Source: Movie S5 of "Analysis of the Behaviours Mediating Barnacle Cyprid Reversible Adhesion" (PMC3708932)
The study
The authors use high-speed photography through a microscope to film living cypris larvae (the final larval stage) of the acorn barnacle Semibalanus balanoides as they explore clean polystyrene surfaces in filtered seawater, to study how the larvae attach temporarily and come away.

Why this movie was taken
It is a close view of one antennule at the surface, to examine the attachment under mechanical stress. The third antennular segment carries the adhesive disc, covered in fine cuticular villi, with radial setae and a flap-like velum around it; the second segment joins it to the rest of the limb. Single panel, transmitted light, greyscale, no stain or marker; wild-collected larvae. Inverted microscope, 60x objective, seen from below through the surface; depth of field is very shallow. Recorded at 500 frames per second; the caption gives about 2 s, but 429 frames at that rate would be about 0.9 s, so exact timing is unsure. No clock or scale bar.

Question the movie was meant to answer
How do the antennule, its disc and the structures around the disc behave over time in relation to the surface?

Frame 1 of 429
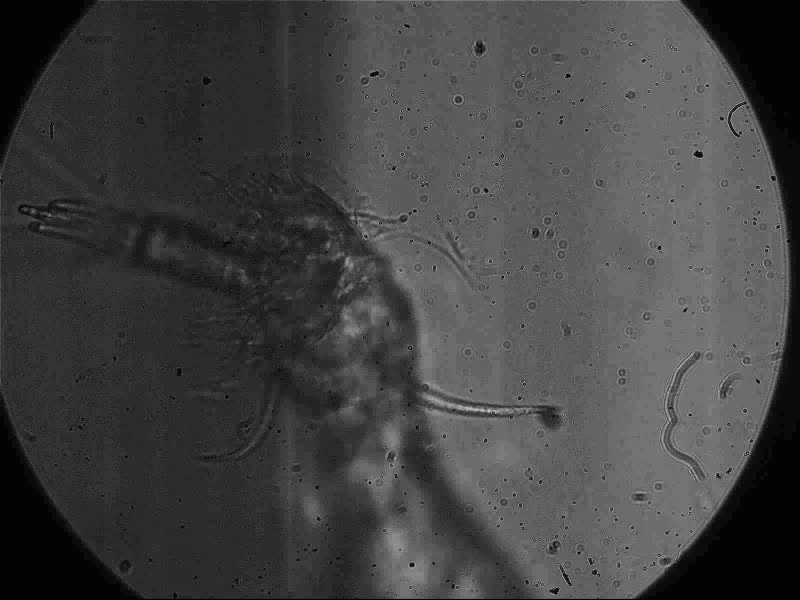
The antennule is the walking and sensing limb of a non-feeding larva whose main task is to choose a permanent home. It has four segments. The blurred second segment rises away from the surface toward the body, the third carries the villus-covered disc, and the slender fourth projects sideways, ending in a cluster of setae. In cyprids generally, unicellular glands supply a proteinaceous secretion to the disc, which holds the limb down in a thin film. The fine villi probably let the disc conform to the surface, and muscles then pull or twist it free so the larva can step again. The setae carry mechanical and chemical information. The experiment asks how this reversible bond, and the velum and radial setae around it, behave when the limb is loaded.

At the start, the third segment lies close to the surface, with a fringe of fine hair-like projections spread around its outer end and along the flank beside the fourth segment. The setae are deployed: the fourth segment's tips and a long, gently curved seta near the joint with the second segment are sharp, so they lie near the focal plane. A second, hooked seta springs from the opposite flank, on the fourth segment's side. The disc face is not resolved well enough to show firm contact, and one frame cannot reveal whether the limb is under tension.

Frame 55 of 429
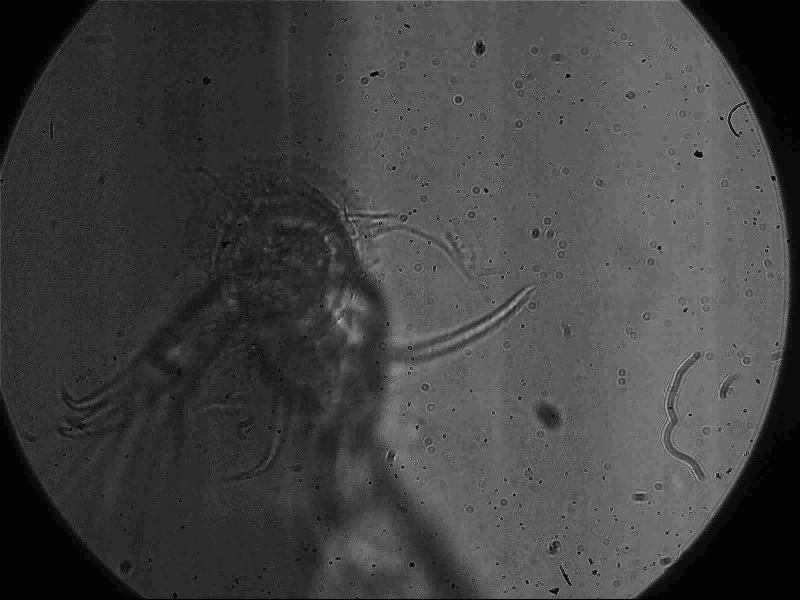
The larva shifts the limb over a disc that appears to stay put, then flicks its fourth segment. The fringed outer end of the third segment and the fine setae beside it hold nearly the same position, while the second segment and its joint swing about 10 degrees toward the fourth segment's side, mostly by frame 25 (about 50 ms at 500 frames per second), and then hold. The third segment looks shorter and more upright. That fits a limb pivoting on an attached disc, probably under muscle or body movement, although the adhesive contact itself is unresolved. The long seta near the joint swings round toward the disc end through roughly 40 degrees, the opposite way to the second segment's swing, so its base is probably turning with a twisting third segment.

The fourth segment holds its outward pose until about frame 37, then sweeps back toward the second segment by frame 55, with its setae trailing. This takes under 40 ms. In cyprids such flicking is thought to refresh water around chemosensory setae.

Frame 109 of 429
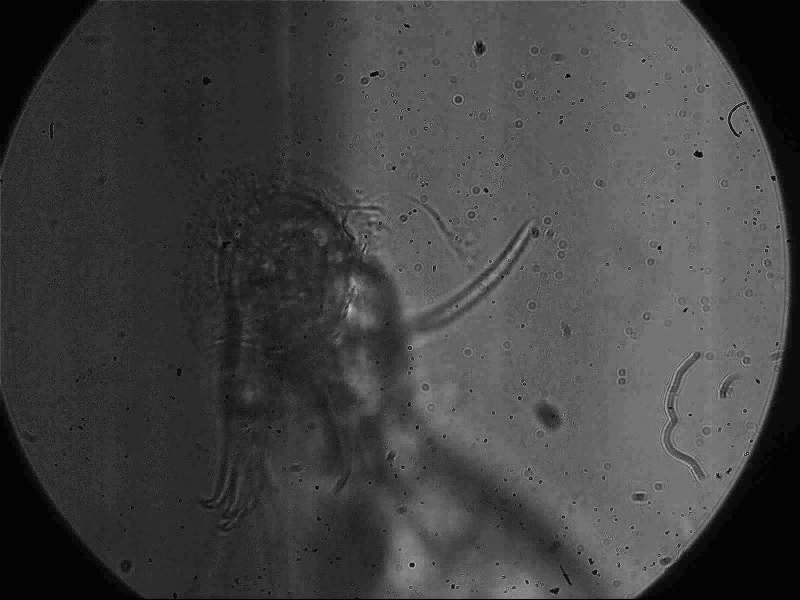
The larva keeps working the limb over a disc end that stays almost in place, and the load now comes from a different direction. The second segment is nearly still until about frame 70, then swings some 15 degrees away from the fourth segment's side, fastest before frame 100, reversing its earlier drift. The long seta near the joint turns toward the disc end until about frame 102 and then slips back a degree or so, while the hooked seta on the opposite flank swings toward the joint. Both fit a twisting third segment rather than only a bending joint. The fringed margin shifts little, as expected if the disc holds while the body turns around it. Such twisting would put shear and torsion on the adhesive; in cyprids it can precede peeling, but no release is visible here.

The fourth segment moves on its own schedule. It ends its inward sweep near frame 64, flicks outward by about 17 degrees up to frame 77, fastest after frame 73, then sweeps about 40 degrees toward the second segment by frame 94 (about 34 ms at 500 frames per second). That suggests its own muscles drive a second flick.

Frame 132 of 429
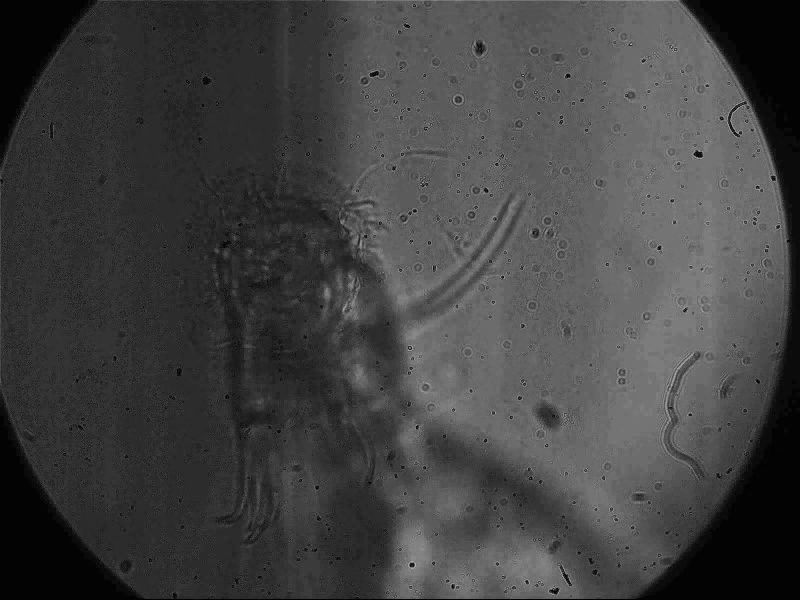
The attachment is still holding, but the limb jerks briefly and the disc margin then deforms under load. Between frames 111 and 117 the third segment shifts back quickly, fastest at frames 112–114, and the disc face moves with it by a smaller amount, while the long seta near the joint slips about a degree away from the disc end. From about frame 118 that seta turns steadily toward the disc end again and the second segment creeps further from the fourth segment's side, so twist builds once more. By frame 132 the smooth dome of the third segment's outer end has become flatter and creased, with short setae splayed around its rim. This is probably the flexible cuticle and velum wrinkling as the disc is sheared; a tilt through the thin focal plane could add to it. I see no clear release.

One fine, long seta beside the rim, curled back toward the joint at frame 109, flips outward as the jerk begins, leaving its old position by frame 113 (about 4 ms at 500 frames per second), and lies swept outward by frame 117. A bent, springy hair slipping off the surface would behave this way, and a small slip of the nearby margin is possible. The fourth segment's setae swing slightly outward until about frame 121, then back toward the second segment.

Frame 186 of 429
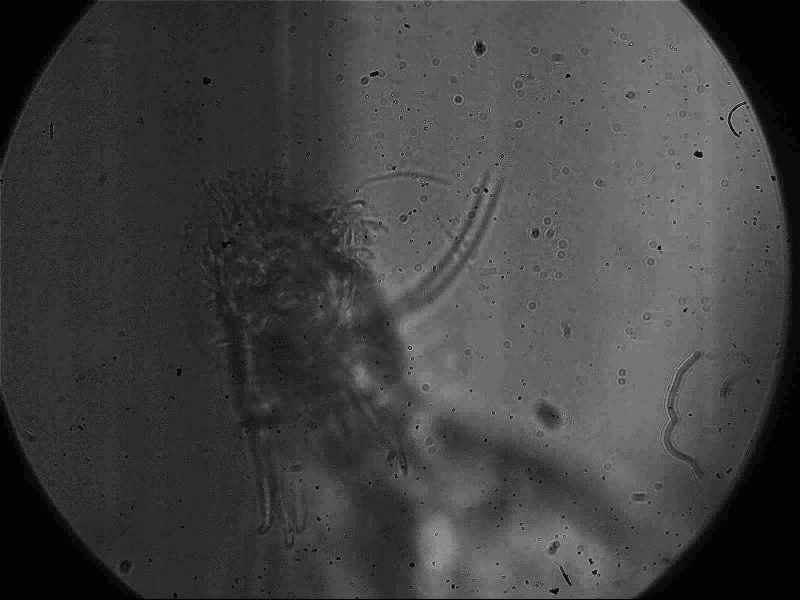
The larva keeps the limb twisted against a disc that still holds, but the motion slows, as if muscle pull is nearing balance with the resisting adhesive and cuticle. The long seta near the joint turns further toward the disc end, mostly by frame 150 (about 36 ms at 500 frames per second), then only creeps. The second segment drifts slightly further from the fourth segment's side.

The disc margin changes most. The smooth outer dome seen earlier gives way by about frame 159 to a ragged crown of short projections, and the disc face looks tufted rather than smooth. These are probably radial setae and velum, perhaps with villi, exposed as the segment tilts and its margin is drawn back toward the joint. Early peeling at the edge would look similar, and focus contributes, but the outer end has not travelled, so I see no detachment.

The fourth segment's setae swing a little further toward the second segment and their hooked tips straighten, suggesting drag on them eases as the sweep ends.

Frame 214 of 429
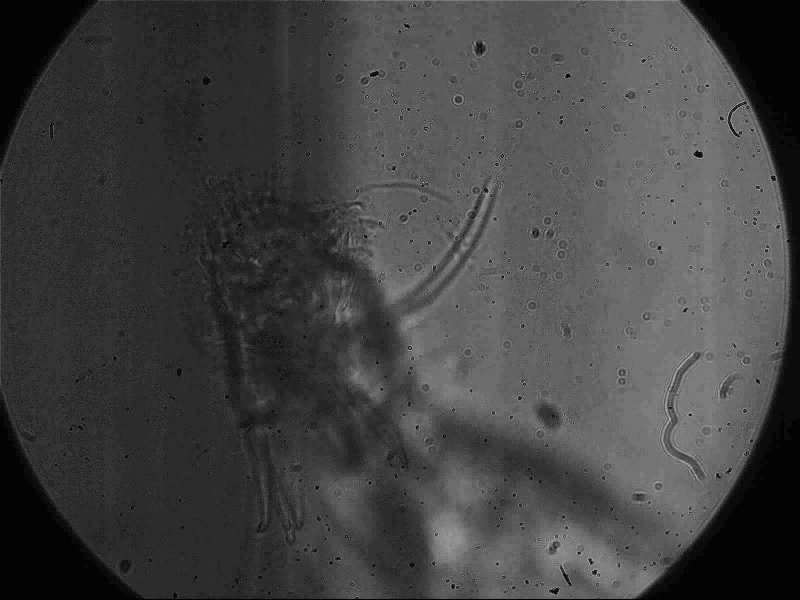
The larva is in a near-hold: the disc end stays in place while the limb settles slightly around it. Over these 28 frames (about 56 ms at 500 frames per second), the fourth segment's setae and the second segment barely move. That fits muscle pull nearly balanced by the adhesive and cuticle, although the force itself cannot be seen.

The remaining change is a slow creep. The long seta near the joint draws its tip back slightly, and the fine curved seta beside the rim shifts a little toward the joint. The ragged crown at the outer margin loses definition, mostly late in the interval. Together these suggest a small tilt of the third segment, carrying the radial setae and velum out of the thin focal plane. Lifting of the disc edge would look similar, but nothing snaps back or travels, so I see no release.

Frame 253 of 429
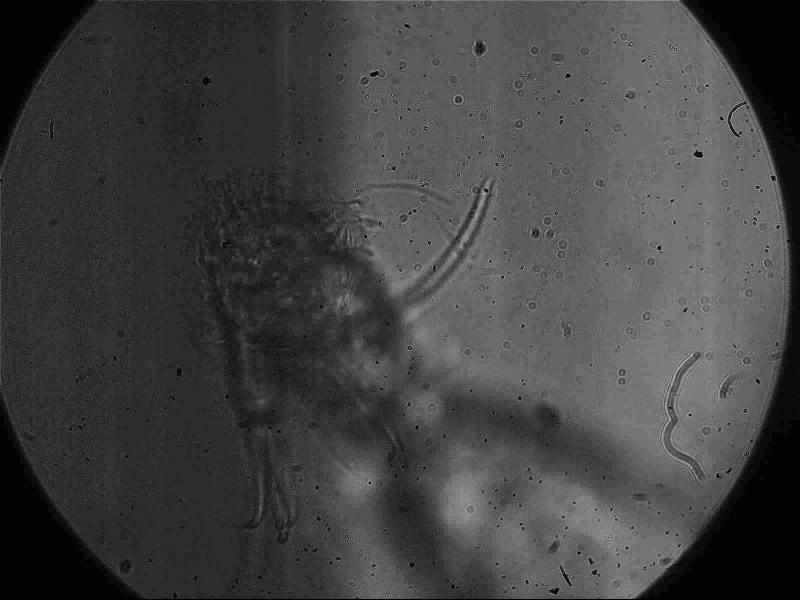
The larva ends its near-hold and loads the limb again, while the disc end stays where it was. The second segment barely moves until about frame 247, then shifts quickly further from the fourth segment's side by frame 253 (about 12 ms at 500 frames per second). This continues the earlier swing, so muscle or body movement is probably adding load to an adhesive that still holds. The long seta near the joint changes only slightly, so most of this motion is probably bending at the joint rather than further twist of the third segment.

The crown of short projections sharpens again with its outer edge nearly unmoved. Such a reversible change favours slight tilting through focus over progressive peeling, though the contact itself remains unresolved.

The fourth segment makes another small, independent flick: its setae swing outward by about 15 degrees between frames 224 and 230 (about 12 ms), then return more slowly, over some 40 ms, toward the second segment. Their tips hook backward on the return, as expected if water drag bends flexible setae.

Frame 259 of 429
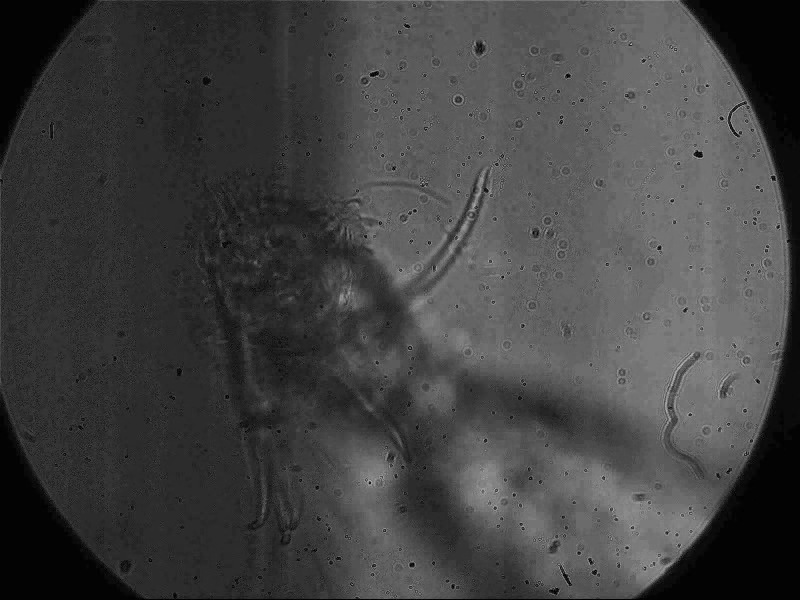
The larva keeps adding load through the joint while the disc end still holds. Over about 12 ms at 500 frames per second, the second segment moves steadily further from the fourth segment's side, carrying the joint with it. The outer rim and the fine curved seta beside it stay almost in place. The near flank of the third segment is therefore probably being drawn out between a moving joint and an anchored disc.

The long seta near the joint now shifts and turns a little toward the disc end, so the third segment is tilting or twisting again rather than only the joint bending. The hooked seta of the opposite flank, which earlier swung round to the joint and blurred, sharpens there into a long hair, which suggests that this end is tilting into the shallow focal plane. Projections at the rim's far corner stand out more separately, perhaps radial setae as the margin strains, though focus could explain this. The fourth segment is nearly still, and I see no release.

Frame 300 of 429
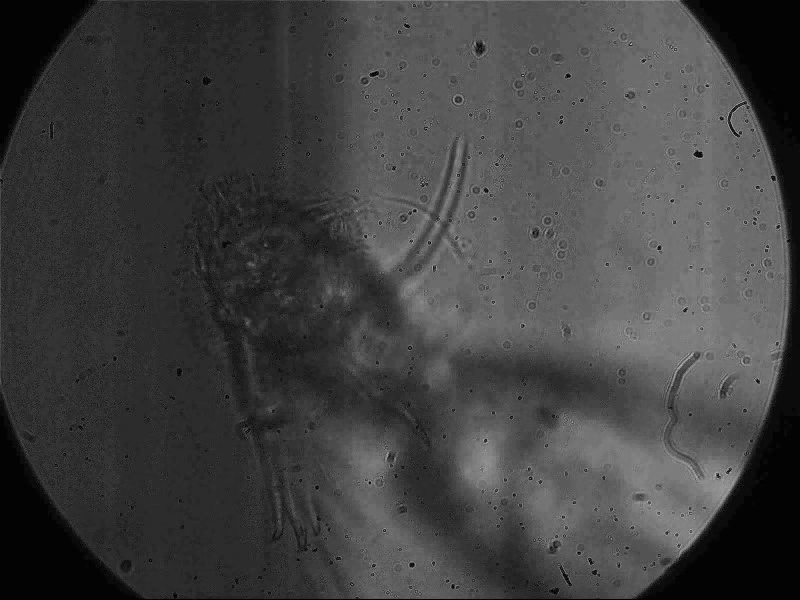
The larva swings the limb further around a disc end that still holds, but the disc margin is no longer moving evenly. The second segment turns further from the fourth segment's side, mostly by frame 273 (about 28 ms at 500 frames per second), then nearly settles. The long seta near the joint keeps turning toward the disc end until about frame 285, so twist is still being added to the third segment.

The fine seta beside the rim bends over toward the joint between frames 266 and 273. Then, between about frames 280 and 284 (8 ms), the third segment makes a quick small step toward the fourth segment's side and does not return. The disc face shifts by about half as much and takes on a rounder outline, the short setae at the rim corner nearest the long seta fan out, and the far corner hardly moves. Uneven shear or tilt of a flexible margin would do this; a small local slip or peel is possible, but the contact is unresolved and the disc as a whole is not released.

The fourth segment flicks outward between frames 263 and 271, pauses, swings back from about frame 280, then creeps past its starting pose toward the second segment, again probably under its own muscles.

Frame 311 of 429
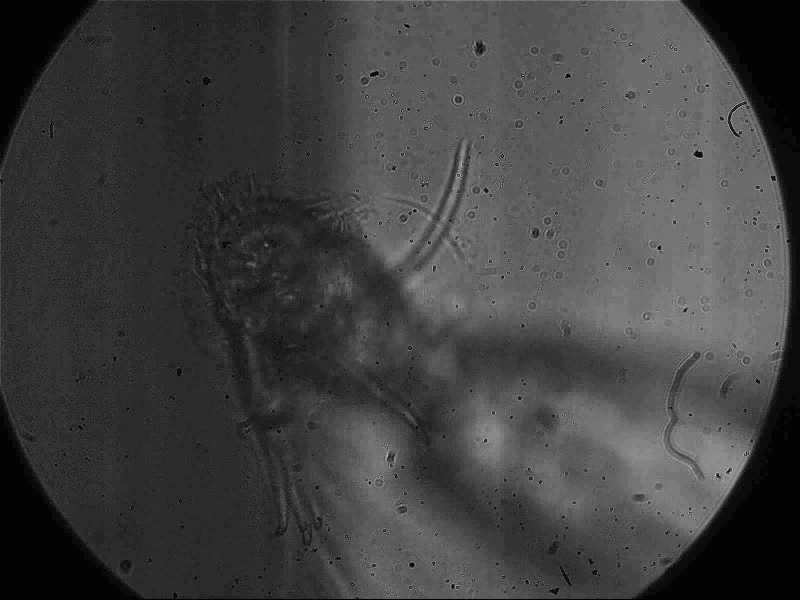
The larva keeps hauling on the limb, and the load now seems to pull the third segment lengthwise more than twist it, while the disc end holds. After nearly settling, the second segment moves steadily further from the fourth segment's side over about 22 ms at 500 frames per second, carrying the joint with it. The long seta near the joint shifts slightly away from the disc end with little turning, so its base is being drawn toward the joint.

The outer rim does not follow. The flexible cuticle between them is therefore probably stretching or tilting, passing tension to the adhesive. The second, sharp seta at the joint comes back into view and the short rim setae separate more clearly, which fits a small tilt through the shallow focal plane; strain or lifting of the margin could contribute. The fourth segment only creeps toward the second segment, and I see no release.

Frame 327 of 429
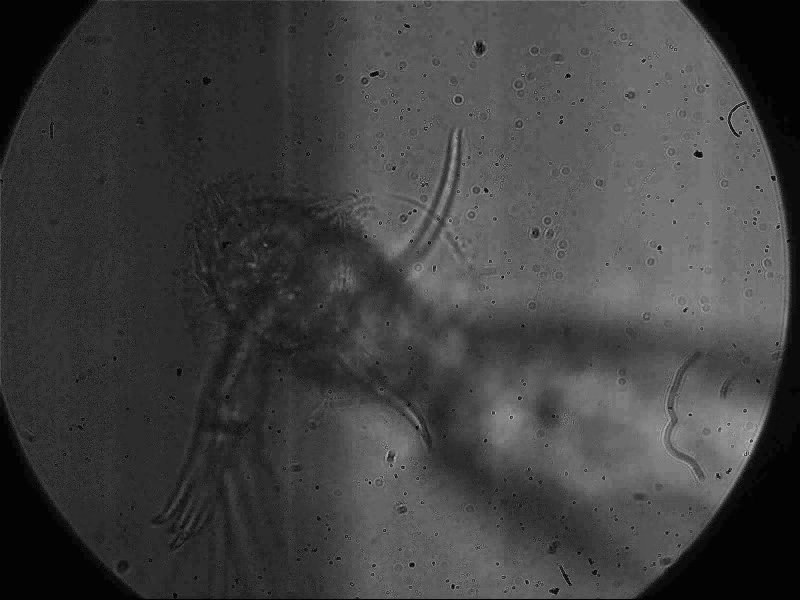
The larva resumes twisting the limb against a disc end that still holds, and sends its fourth segment on a fast outward sweep. The second segment keeps moving away from the fourth segment's side throughout. The long seta near the joint turns back toward the disc end, so rotation is added again to the mainly lengthwise pull. The second seta at the joint becomes sharper and shows its hooked tip, as that end tilts further into the shallow focal plane. The rim crown barely travels, and I see no release.

The fourth segment barely moves until about frame 316, then swings outward, fastest from about frame 322 to 327 (10 ms at 500 frames per second). Its stouter terminal setae lead while long, fine ones trail toward the second segment, probably bent back by drag. Such different responses fit setae of unequal length and stiffness, and the stroke would carry them into fresh water. The anchored disc evidently leaves this sensory segment free to move.

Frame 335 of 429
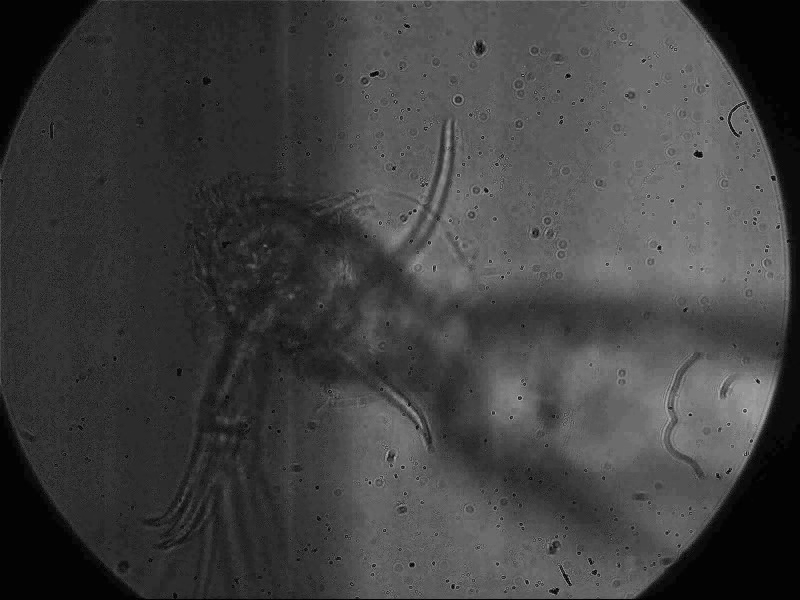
The larva keeps pulling the limb sideways against a disc end that still holds, while the fourth segment's outward stroke runs out. Over about 16 ms at 500 frames per second, the second segment moves steadily further from the fourth segment's side. The long seta near the joint shifts that way and slightly toward the disc end with little turning, so the third segment is probably being sheared or tilted more than twisted. The rim hardly travels, but its far-corner projections and the fine setae on the joint side stand out more clearly. Tilt into focus explains this best, although strain on the margin could contribute; I see no release.

The fourth segment's shaft is nearly still. Its stout setae move only slightly further outward, mostly by about frame 331, and their tips curve outward, while the fine trailing setae swing after them. This fits flexible setae catching up as the stroke slows and drag on them falls.

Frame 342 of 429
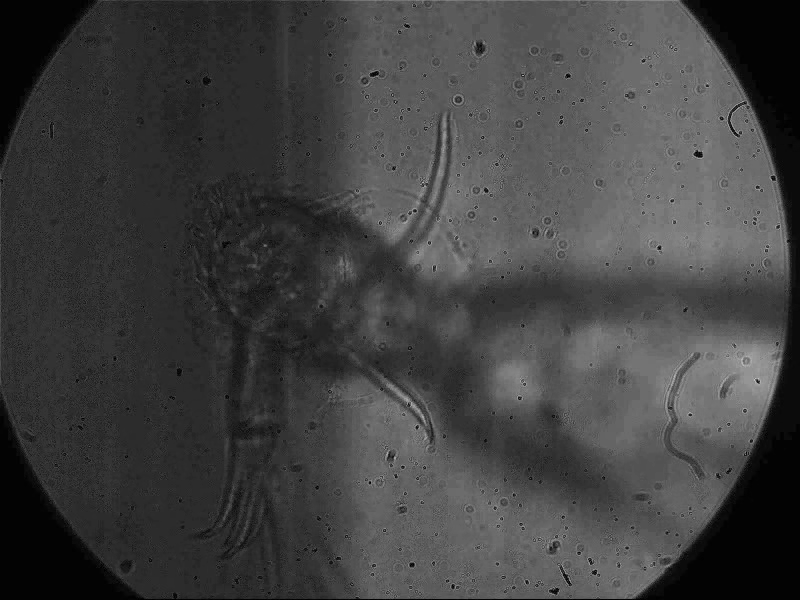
The fourth segment reverses its outward stroke and snaps back toward the second segment, while the larva keeps pulling on a disc end that still holds. The return is under way by frame 337 and largely complete by frame 339, about 6 ms at 500 frames per second, and then the shaft almost stops. The stout setae are carried along with their tips hooked outward, as drag would bend them, and the fine setae stay on the second segment's side. Such a quick reversal suggests opposing pulls, probably muscle against muscle or against springy cuticle.

The second segment moves more steadily, further from the fourth segment's side, and the long seta near the joint shifts that way and slightly toward the disc end. The rim crown stays put, yet the disc face shows a rounder, clearer outline. The third segment is therefore probably tilting under load, bringing the disc nearer the focal plane. The contact remains unresolved, and I see no release.

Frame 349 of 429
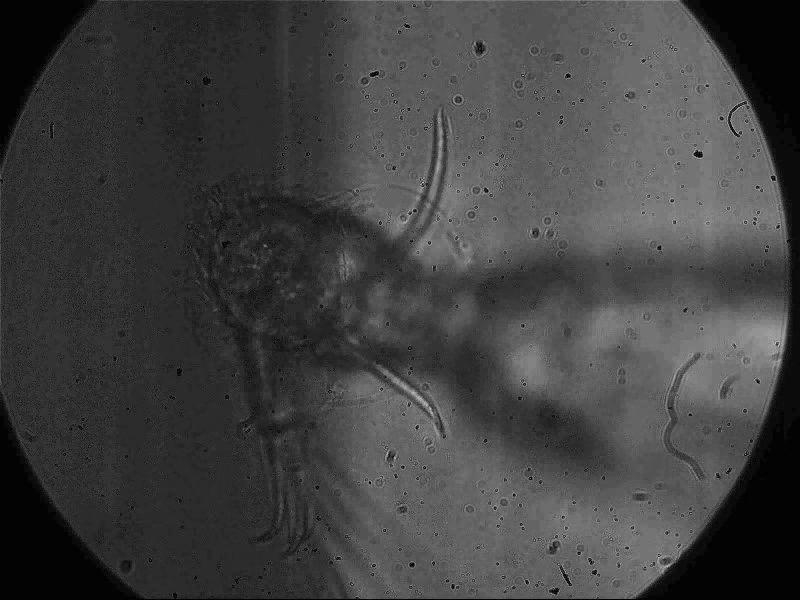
The larva turns the limb around a disc end that still holds, so twist is again being added to the pull. Over about 14 ms at 500 frames per second, the second segment moves steadily further from the fourth segment's side. The long seta near the joint shifts slightly that way and toward the disc end, while the second, hooked seta on the opposite flank moves away from the disc end. These opposite shifts fit a few degrees of rotation of the third segment, which pure sideways shear would not produce. The rim crown barely travels, and I see no release.

After its brief near-stop, the fourth segment resumes its sweep toward the second segment, at first slowly, then faster from about frame 345. It moves much further than limb rotation alone would carry it, so its own muscles probably contribute. Its shaft looks narrower, and the stout setae and the long fine ones fan apart, suggesting that the segment also tilts or rolls. The stout tips still hook outward, trailing the stroke as drag would bend them.

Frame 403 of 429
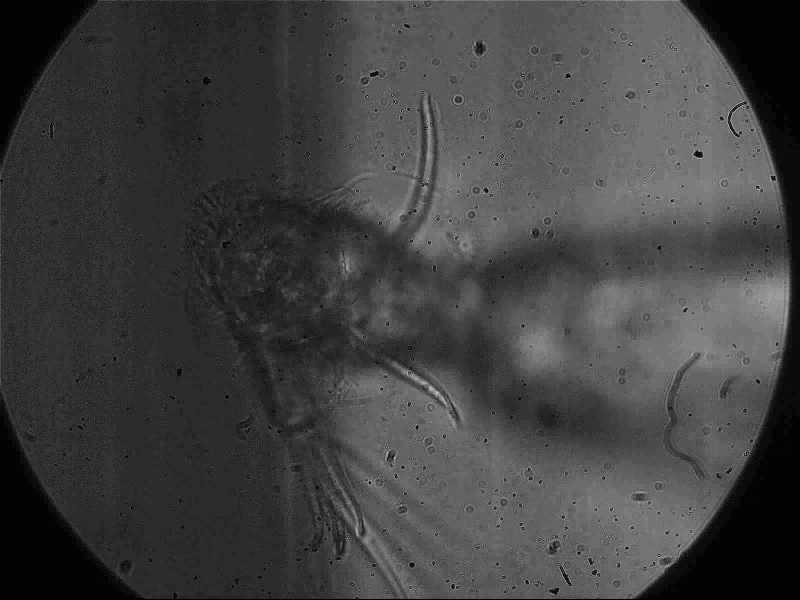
The larva briefly eases its pull, then twists the limb harder, while the disc end still holds. Until about frames 367–376 the second segment swings back about 3 degrees toward the fourth segment's side, reversing its long drift, and the long seta slips back by a similar amount. The disc's margin, already rounded when the easing begins, changes little. The second segment then returns, fastest after frame 394, and finishes beyond its starting position. The long seta near the joint turns toward the disc end as its hooked partner moves away, so rotation builds again. By about frame 398 the margin on the fourth segment's side has flattened somewhat and the far-corner fringe stands out. Springy cuticle yielding to the renewed twist would do this, although tilt through focus could add to it. The rim shifts little and I see no release.

The fourth segment ends its inward sweep by frame 358, flicks outward by frame 367, mostly over the last 8 ms or so at 500 frames per second, drifts slightly further until about frame 384, then swings back. Limb rotation acts in the same direction during that return, but the swing is much larger, so its own muscles probably contribute.

